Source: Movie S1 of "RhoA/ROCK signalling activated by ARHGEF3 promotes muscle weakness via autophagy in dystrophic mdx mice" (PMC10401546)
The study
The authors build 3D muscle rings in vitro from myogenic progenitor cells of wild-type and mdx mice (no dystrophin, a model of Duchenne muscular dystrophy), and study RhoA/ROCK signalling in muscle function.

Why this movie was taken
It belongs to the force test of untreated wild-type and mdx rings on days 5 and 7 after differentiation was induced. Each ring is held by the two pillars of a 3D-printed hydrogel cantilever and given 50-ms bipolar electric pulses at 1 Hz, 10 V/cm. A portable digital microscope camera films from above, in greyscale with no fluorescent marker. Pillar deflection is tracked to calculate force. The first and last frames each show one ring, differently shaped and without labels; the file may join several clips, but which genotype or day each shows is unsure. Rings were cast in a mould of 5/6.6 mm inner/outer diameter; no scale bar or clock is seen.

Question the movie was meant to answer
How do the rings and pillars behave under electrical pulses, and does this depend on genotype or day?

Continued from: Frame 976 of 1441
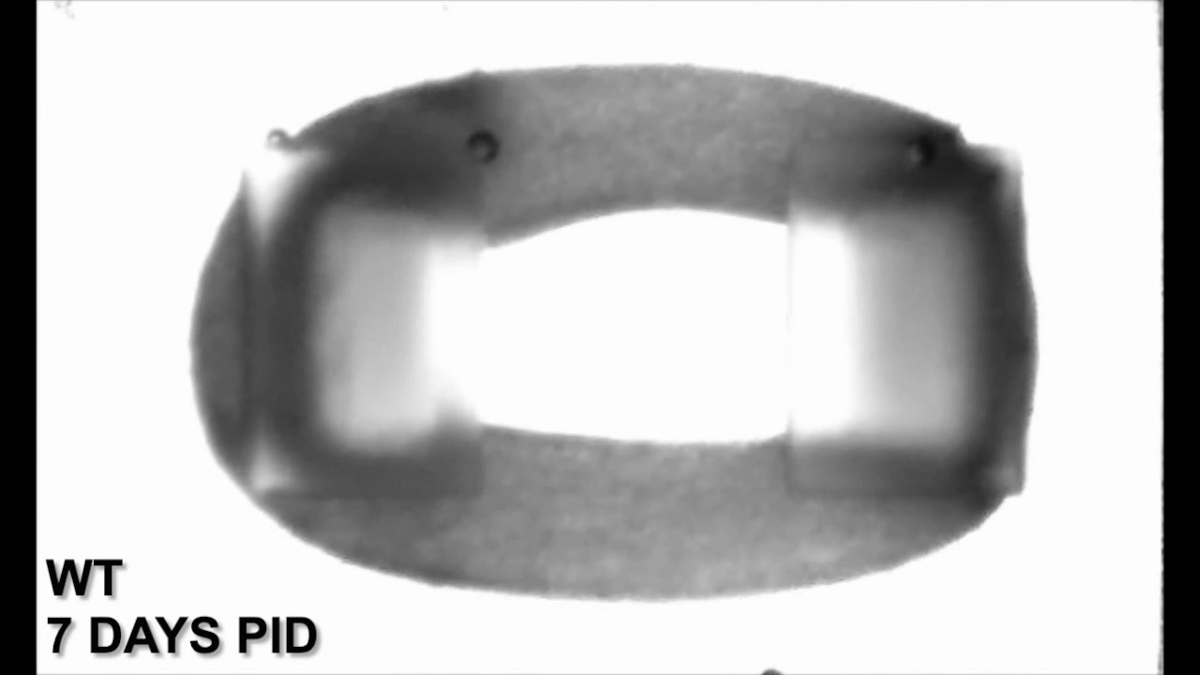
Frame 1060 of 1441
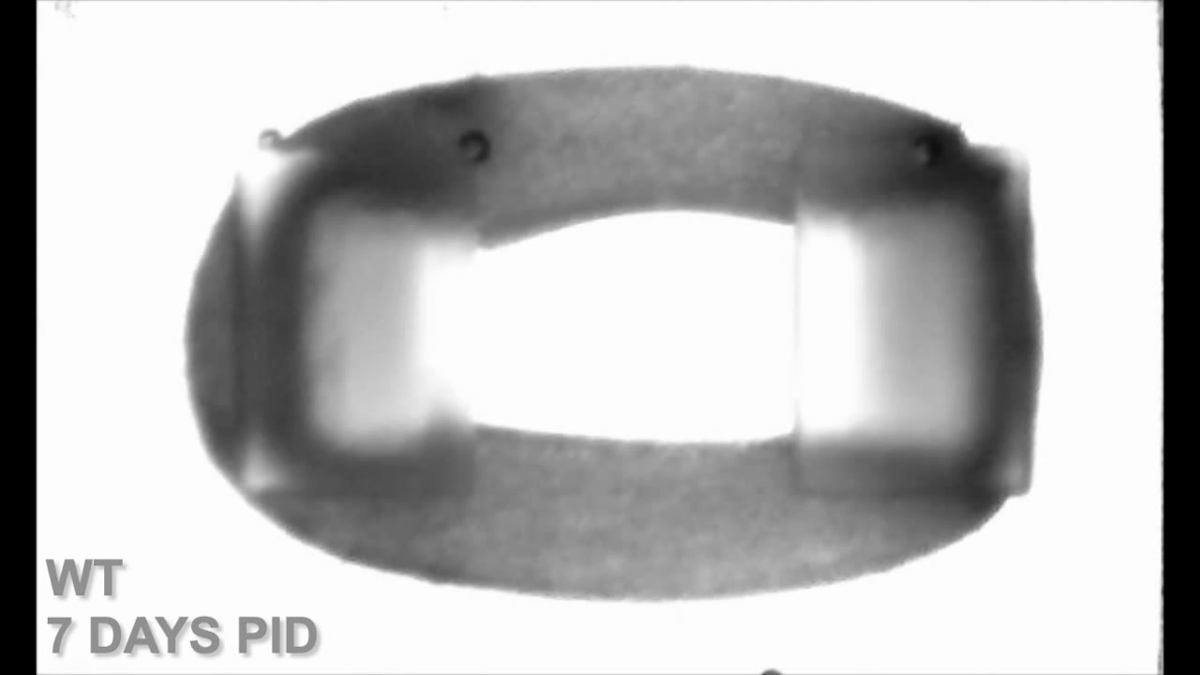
The wild-type day-7 ring relaxes from the contraction at frame 976 and twitches twice more, near frames 1006 and 1036, before returning to rest in the current frame, where the label is fading. After the frame-976 peak both pillars spring outward, and within about twelve frames the gap between them and the specks on the tissue near each end have widened by about 3%.

Brief shortening that fully reverses is what twitches produce: as calcium is probably pumped back by SERCA, cross-bridges detach and the stored elastic force of the bent pillars re-extends the muscle. The two new twitches are as large as the earlier ones to within about a tenth, so the ring still responds to each pulse without fatigue, and resting length varies only slightly, so no tone is building up.

The rhythm remains one twitch every 30 frames. That regularity supports 1 Hz pacing, although no pulse marker is shown and calcium itself is not imaged.

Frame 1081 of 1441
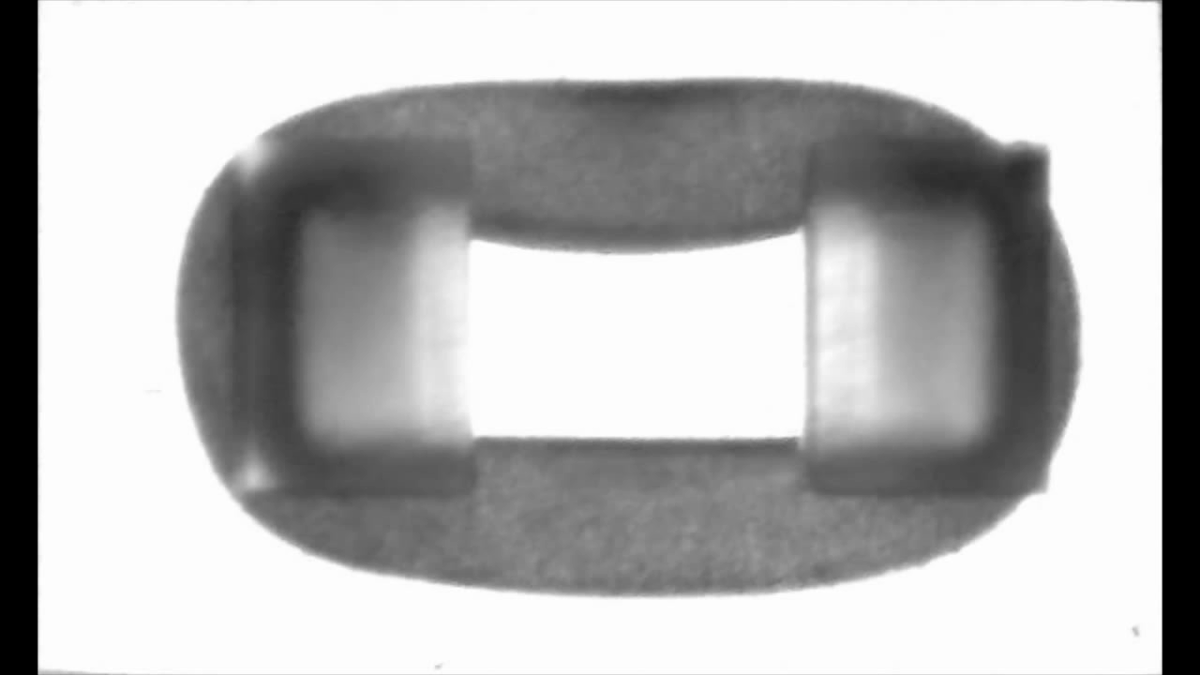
The wild-type day-7 ring twitches once more before its clip ends, and both phases are now visible. Both pillars move inward within three frames, bringing the specks on the tissue about 3–4% closer together. The ring is still short near frame 1067, partly re-lengthened by 1071 and close to resting length by 1077. Fast shortening and slower recovery fit skeletal excitation–contraction coupling: calcium release is nearly simultaneous, whereas relaxation waits for calcium reuptake, probably by SERCA, and cross-bridge detachment while the pillars recoil.

A cut then brings in another ring, unlabelled so far. Its inward-bulging arm, outer indentation and dense patch closely match the mdx day-5 ring, so it is probably that muscle, perhaps at day 7. The local compaction or fold would then have persisted. Its pillars stand about 6% further apart than around the resting wild-type ring, which could mean lower resting tension, but cantilever differences could explain this. Its contraction cannot yet be judged.

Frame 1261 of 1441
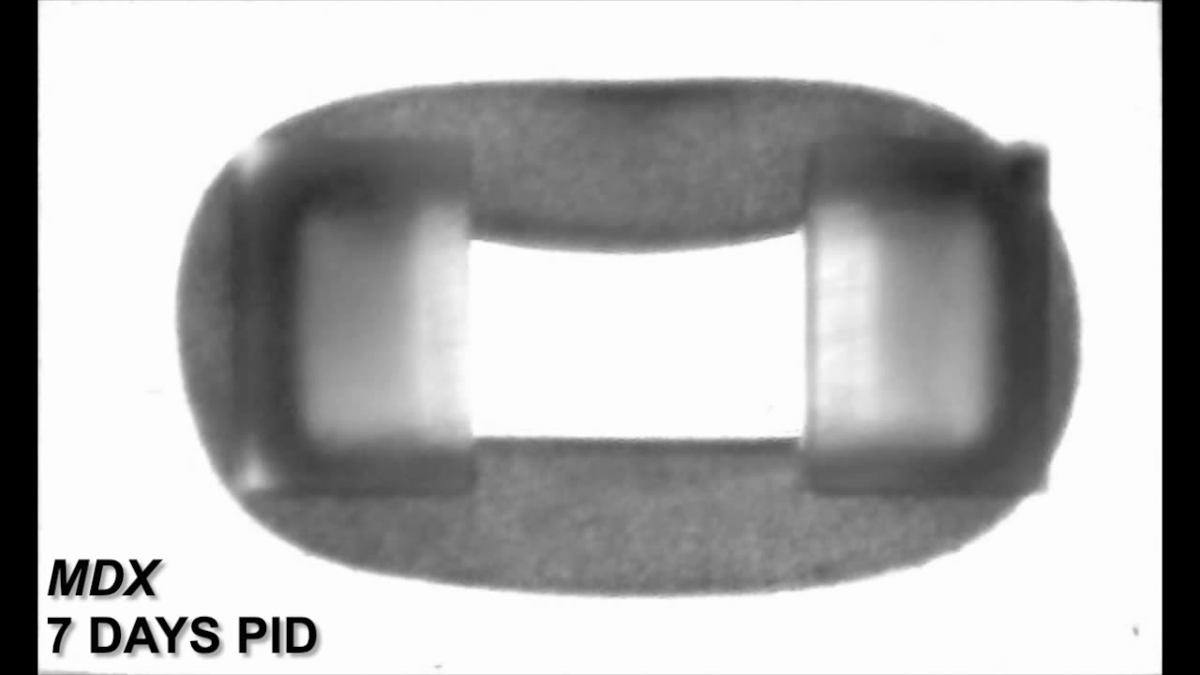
The label confirms mdx muscle seven days after differentiation was induced, and the ring twitches, but very weakly. After an opening held picture, four contractions peak near frames 1162, 1192, 1222 and 1252. In each, the two pillars and the outer margins of the tissue move inward together, yet the gap between the pillars narrows by only about 0.3%, about a tenth of the wild-type day-7 movement. The pull is hard to see by eye, but it recurs every 30 frames and reverses each time, as paced twitches should.

The dystrophin-deficient myotubes therefore still respond to pulses, but they deliver little shortening to the pillars. Poor sarcomere assembly, weak calcium release, loss of contracting myotubes or reduced lateral force transmission could each explain it.

The inward-bulging arm and dense patch still match the day-5 mdx ring, so this is probably the same tissue. If so, its twitch has fallen to about 40% of its day-5 size, whereas the wild-type movement was larger at day 7. Remounting on a different or stiffer cantilever could contribute. The steady form argues against slowly rising tone, contracture or tissue failure.

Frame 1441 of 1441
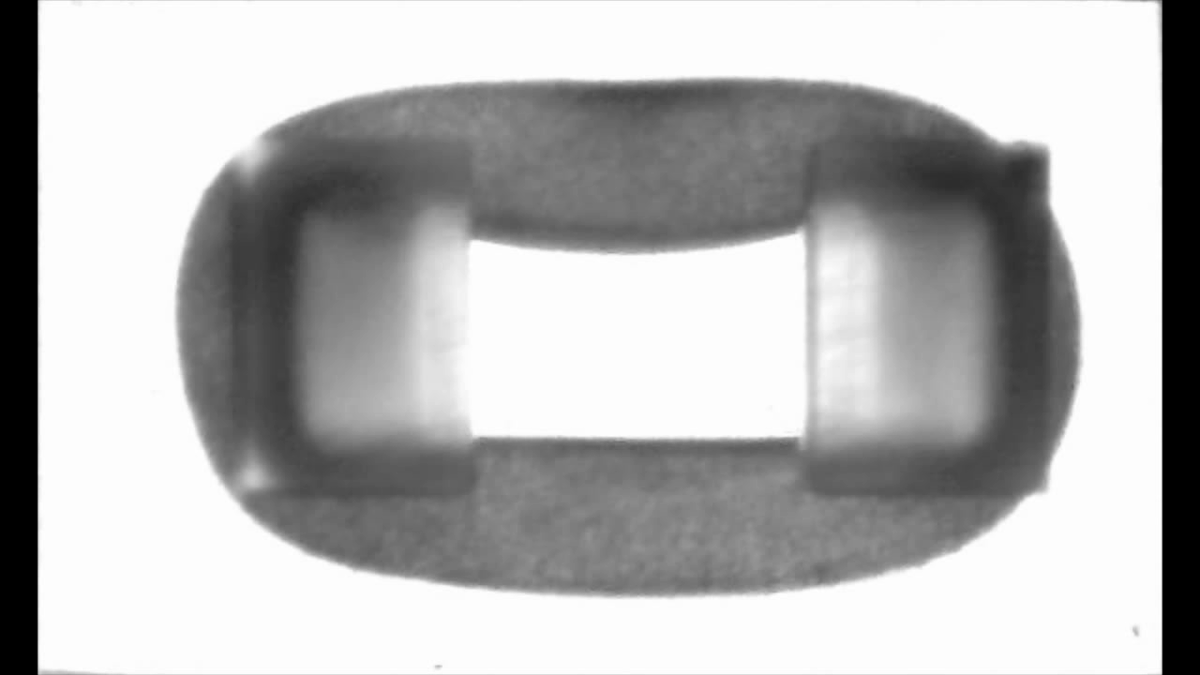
The mdx day-7 ring keeps twitching at the same very small size, with five more contractions near frames 1282, 1312, 1342, 1372 and 1402, each narrowing the gap between the pillars by about 0.3%. No further twitch is resolved where the next would fall, near frame 1432, before the movie ends. The pulses may have stopped, or the response may have dropped into the noise.

The small twitches do not fade from pulse to pulse before then, and they reverse each time, so the weakness is not fatigue within the clip and does not come with lasting contracture, creep or tearing.

Across the clips, all four rings twitch at one 30-frame rhythm, but by very different amounts: about 2.4% of the gap in wild-type and 0.9% in mdx at day 5, and 3.4% and 0.3% at day 7. Wild-type movement is larger on the later day and mdx movement smaller. That fits functional maturation in wild-type and its failure or reversal without dystrophin, where faulty sarcomere assembly, calcium release or force transmission, and altered RhoA/ROCK signalling, could contribute. One ring per condition and uncalibrated pillars keep this from being proof.

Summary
Each muscle ring loads two elastic pillars. Normally, a pulse depolarises the myotubes, calcium release lets myosin shorten the tissue and bend the pillars, and calcium reuptake lets pillar recoil re-extend it. The four clips show different conditions, so shape changes at the cuts are not contractions, and each opens with about 60 frames of held picture that say nothing about the muscle. No clock is shown, so times are frame numbers. All four rings then twitch every 30 frames, with both pillars moving inward and recovering fully. The gap between pillars narrows by about 2.4% in wild-type day 5 (ten twitches, frames 76–346), 0.9% in mdx day 5 (ten, 436–706), 3.4% in wild-type day 7 (ten, 796–1066) and 0.3% in mdx day 7 (nine, 1162–1402; none resolved near 1432). Twitch size is steady within each clip, and no ring tore, slipped visibly or developed lasting contracture.

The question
The movie answers this for the rings shown. Under pulses, the rings pull both pillars inward within about six frames and relax over about twelve. The 30-frame interval equals 1 Hz if playback is near 30 frames per second, so the twitches are probably paced, though no pulse marker proves it. Movement depends on genotype and day: mdx moves the pillars about a third as far as wild-type at day 5 and about a tenth as far at day 7. From day 5 to day 7 the movement is about 1.4 times larger in wild-type and falls to about 40% in mdx. These are pillar movements in one ring per condition; force needs pillar stiffness and seating height, and the genotype effect needs replicate rings. In human engineered muscle, lower twitch force without normal dystrophin has also been reported at day 7 (PMC12109395) and from day 3 (PMC10882755).

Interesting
1. The mdx ring appears to lose twitch size between day 5 and day 7 while wild-type gains it. In patient-derived human tissue the day-7 deficit later diminished, suggesting delayed maturation (PMC12109395), whereas dystrophin knock-down tissue lacked aligned, striated fibres (PMC10882755). A decline here would point to loss of working myotubes or sarcomeres and not delay alone. I am confident of the difference in movement and unsure of its cause. In the authors' second movie, an mdx ring labelled Y-27632, a ROCK inhibitor, moves its pillars about 1.7% per twitch against 0.7% in the mdx control, again one ring each. Following marked rings daily, with sarcomere staining, calcium imaging and ROCK inhibition, would test this.

2. Shortening is faster than relaxation, most clearly in the wild-type rings. Slow calcium clearance in immature myotubes could limit relaxation; in human myotubes calcium decays about six times more slowly than in adult fibres (PMC4545874). Viscous tissue or gel could do the same. Engineered human muscle without dystrophin relaxes more slowly (PMC9745484), but no such slowing is resolved in these mdx rings, whose day-7 twitch is very small. Calcium imaging alongside force, with partial SERCA inhibition and passive pillar-release controls, would test it.

3. The pillar on the same side of the image leads at twitch onset in all four rings, clearest in wild-type day 7, and both pillars end up moving by similar amounts. Because the side is shared and that pillar also starts back first in wild-type day 7, line-by-line camera readout is a likely cause, with activation from one electrode as an alternative. Filming with the chamber rotated or the electrodes swapped would separate these.

4. The indentation, inward bulge and dense patch recur in both mdx clips, on the opposite arm at day 7, suggesting one ring remounted the other way round. This could be a lasting casting fold or local actomyosin compaction. Recurrence is clear; identity is probable; any link to dystrophin loss is unsupported. Tracking marked rings and histology would test it.

